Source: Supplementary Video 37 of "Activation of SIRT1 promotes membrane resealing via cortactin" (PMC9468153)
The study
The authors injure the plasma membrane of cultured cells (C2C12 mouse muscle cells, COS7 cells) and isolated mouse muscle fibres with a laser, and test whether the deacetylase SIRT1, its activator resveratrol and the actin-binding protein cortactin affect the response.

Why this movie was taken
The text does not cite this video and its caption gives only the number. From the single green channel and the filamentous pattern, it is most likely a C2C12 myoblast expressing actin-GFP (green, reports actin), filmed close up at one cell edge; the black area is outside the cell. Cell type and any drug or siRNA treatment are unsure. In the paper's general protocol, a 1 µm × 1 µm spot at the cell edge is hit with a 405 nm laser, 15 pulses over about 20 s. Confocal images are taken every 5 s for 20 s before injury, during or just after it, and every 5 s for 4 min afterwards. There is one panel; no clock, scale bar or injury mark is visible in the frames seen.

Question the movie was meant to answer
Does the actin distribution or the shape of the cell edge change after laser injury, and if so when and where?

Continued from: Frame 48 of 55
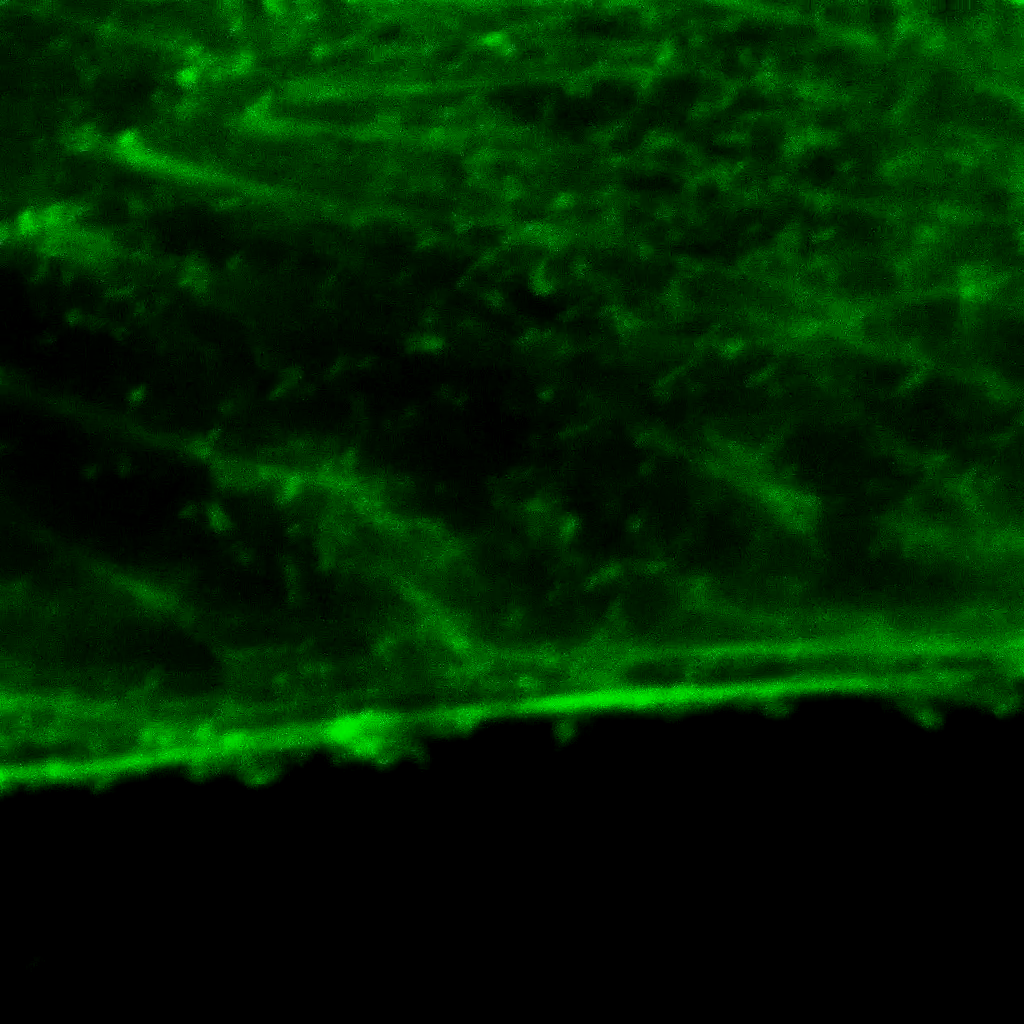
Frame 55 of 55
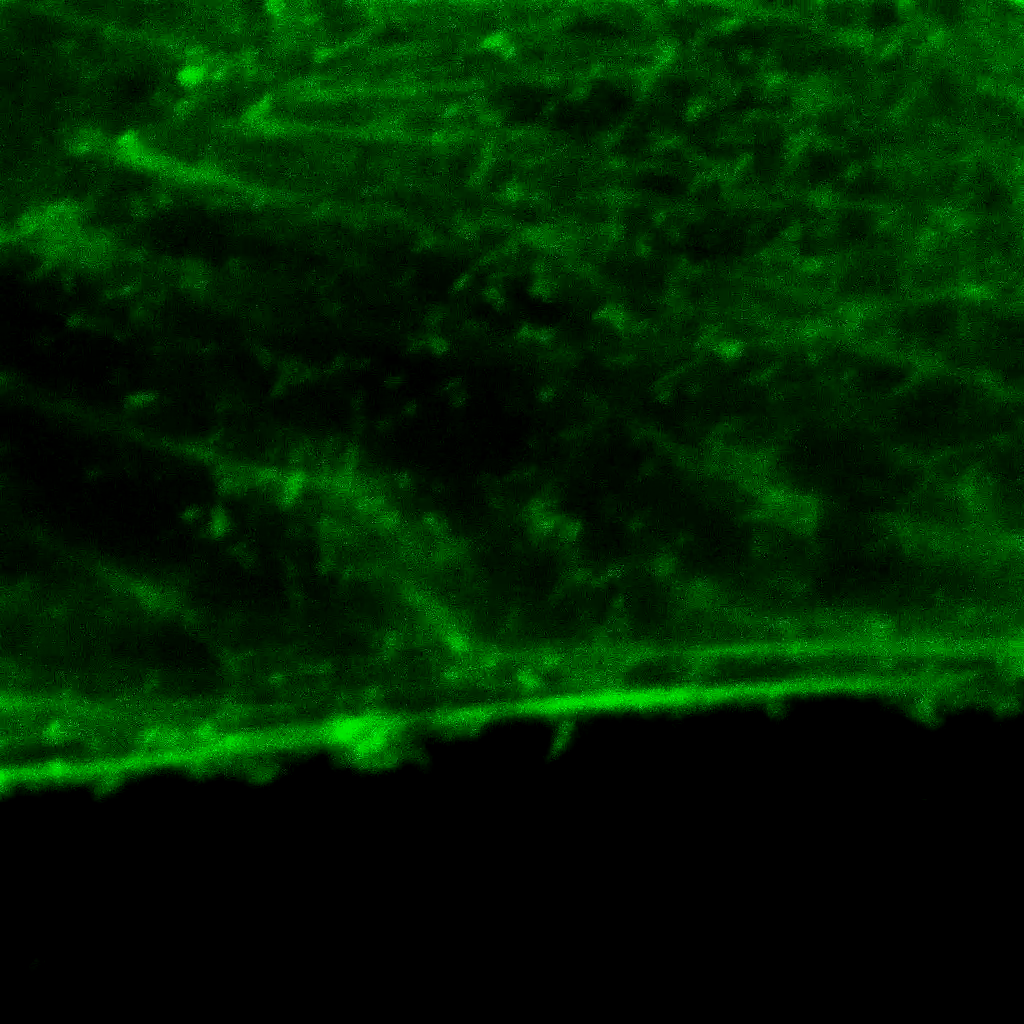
The cell ends the recording with an anchored, largely continuous edge, and it is still assembling actin locally. Just past the thinner stump's end, the short knob lengthens into a slanted spike by about frame 51 and persists. A spike has stood at this place since before the injury, fading and then thickening, so this is renewed growth of a lasting structure, probably a filopodium-like bundle; a retraction fibre is less likely because its tip moves outward while the neighbouring edge stays still. The thickening on the strand's outer side spreads toward the thinner stump, and the margin beside the actin knot also bulges outward slightly, so the injured stretch shows modest protrusive activity. A small actin punctum brightens just behind the edge. The strand itself shows little further gain.

Deeper in the cell, the star-shaped node and its bright spot continue their long fade while a nearby punctum brightens. Bleaching and focus drift probably contribute to the fading, but a punctum brightening against it suggests local assembly.

Overall, the injury removed actin signal locally and abruptly, and recovery was slow and incomplete, without visible edge collapse. Bleaching still cannot be separated from filament loss, and membrane resealing remains untested here.

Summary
The cell, probably a C2C12 myoblast expressing actin-GFP, supports its margin with a thick peripheral actin cable linked to thinner bundles and internal stress fibres. The network was intact through frame 5. At frame 6, probably the first image after about 20 s of irradiation, a short cable segment had lost its signal, consistent with the laser hit. Counting 5 s per frame from there, a faint strand lay along the old track by 35 s (frame 13). It brightened fastest until about frame 20, then slowly, and filled in toward the thicker stump by frame 34. By 245 s (frame 55) its middle matched the much-dimmed cable beyond the thicker stump and reached about 70% of the brighter cable on the other side, with a dim junction at each end. Exchange into bleached filaments or regrowth along surviving ones could explain this.

The cut ends stayed nearly in place, so bridging filaments or adhesions probably held the edge. Meanwhile, stress fibres and a long-standing star-shaped node faded, internal puncta and rods came and went, and small protrusions remodelled along the margin. Imaging bleaching and focus drift probably contributed to the internal changes.

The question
The movie answers this partly. Actin distribution changes abruptly at the injured edge by frame 6. Frames 13, 27 and 41 show slow, incomplete refilling along the old track, and frame 55 a nearly continuous strand. No actin patch fills the gap, although a bright knot persists at the thicker stump. Edge shape changes little: the margin neither collapses nor blebs visibly. Small protrusions grow along both intact stretches from about frame 20, and only late (frames 45–55) does the injured stretch bulge slightly outward. The gap may reflect bleaching, filament loss or both. Published turnover of stress-fibre actin, about 5 min (PMC9639824), would make bleaching alone recover this slowly; equally, muscle repair is described with an F-actin clearance zone beneath an annexin-rich cap (PMC8509258). Without a membrane marker or uninjured control, neither wounding nor resealing is shown, and the internal changes cannot be attributed to injury.

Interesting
First, the thicker stump keeps a bulging actin knot while the cable beyond it dims by at least a third (frames 27–55). A bulge already stood there before the injury. It could be contracted cable, local assembly or an adhesion. Retention is clear, but accumulation is uncertain because the early signal was saturated. Unsaturated imaging with myosin II, paxillin and Arp2/3 markers would help.

Second, the cut ends hardly recoil, suggesting side anchorage, surviving filaments or a gap that is mostly bleaching. I am confident about their position but not the cause. Photoactivated actin marks, phalloidin staining straight after injury and a bleach-only control would separate the possibilities.

Third, the slanted spike just past the thinner stump (frame 55) is the same structure seen at frame 1: it dims by about frame 20, thickens from about frame 44 and lengthens from about frame 49. A lasting adhesion or filopodial base may keep reseeding growth there; whether the wound matters is unknown. Imaging fascin or VASP with a membrane marker, across many injured and uninjured cells, would test this.

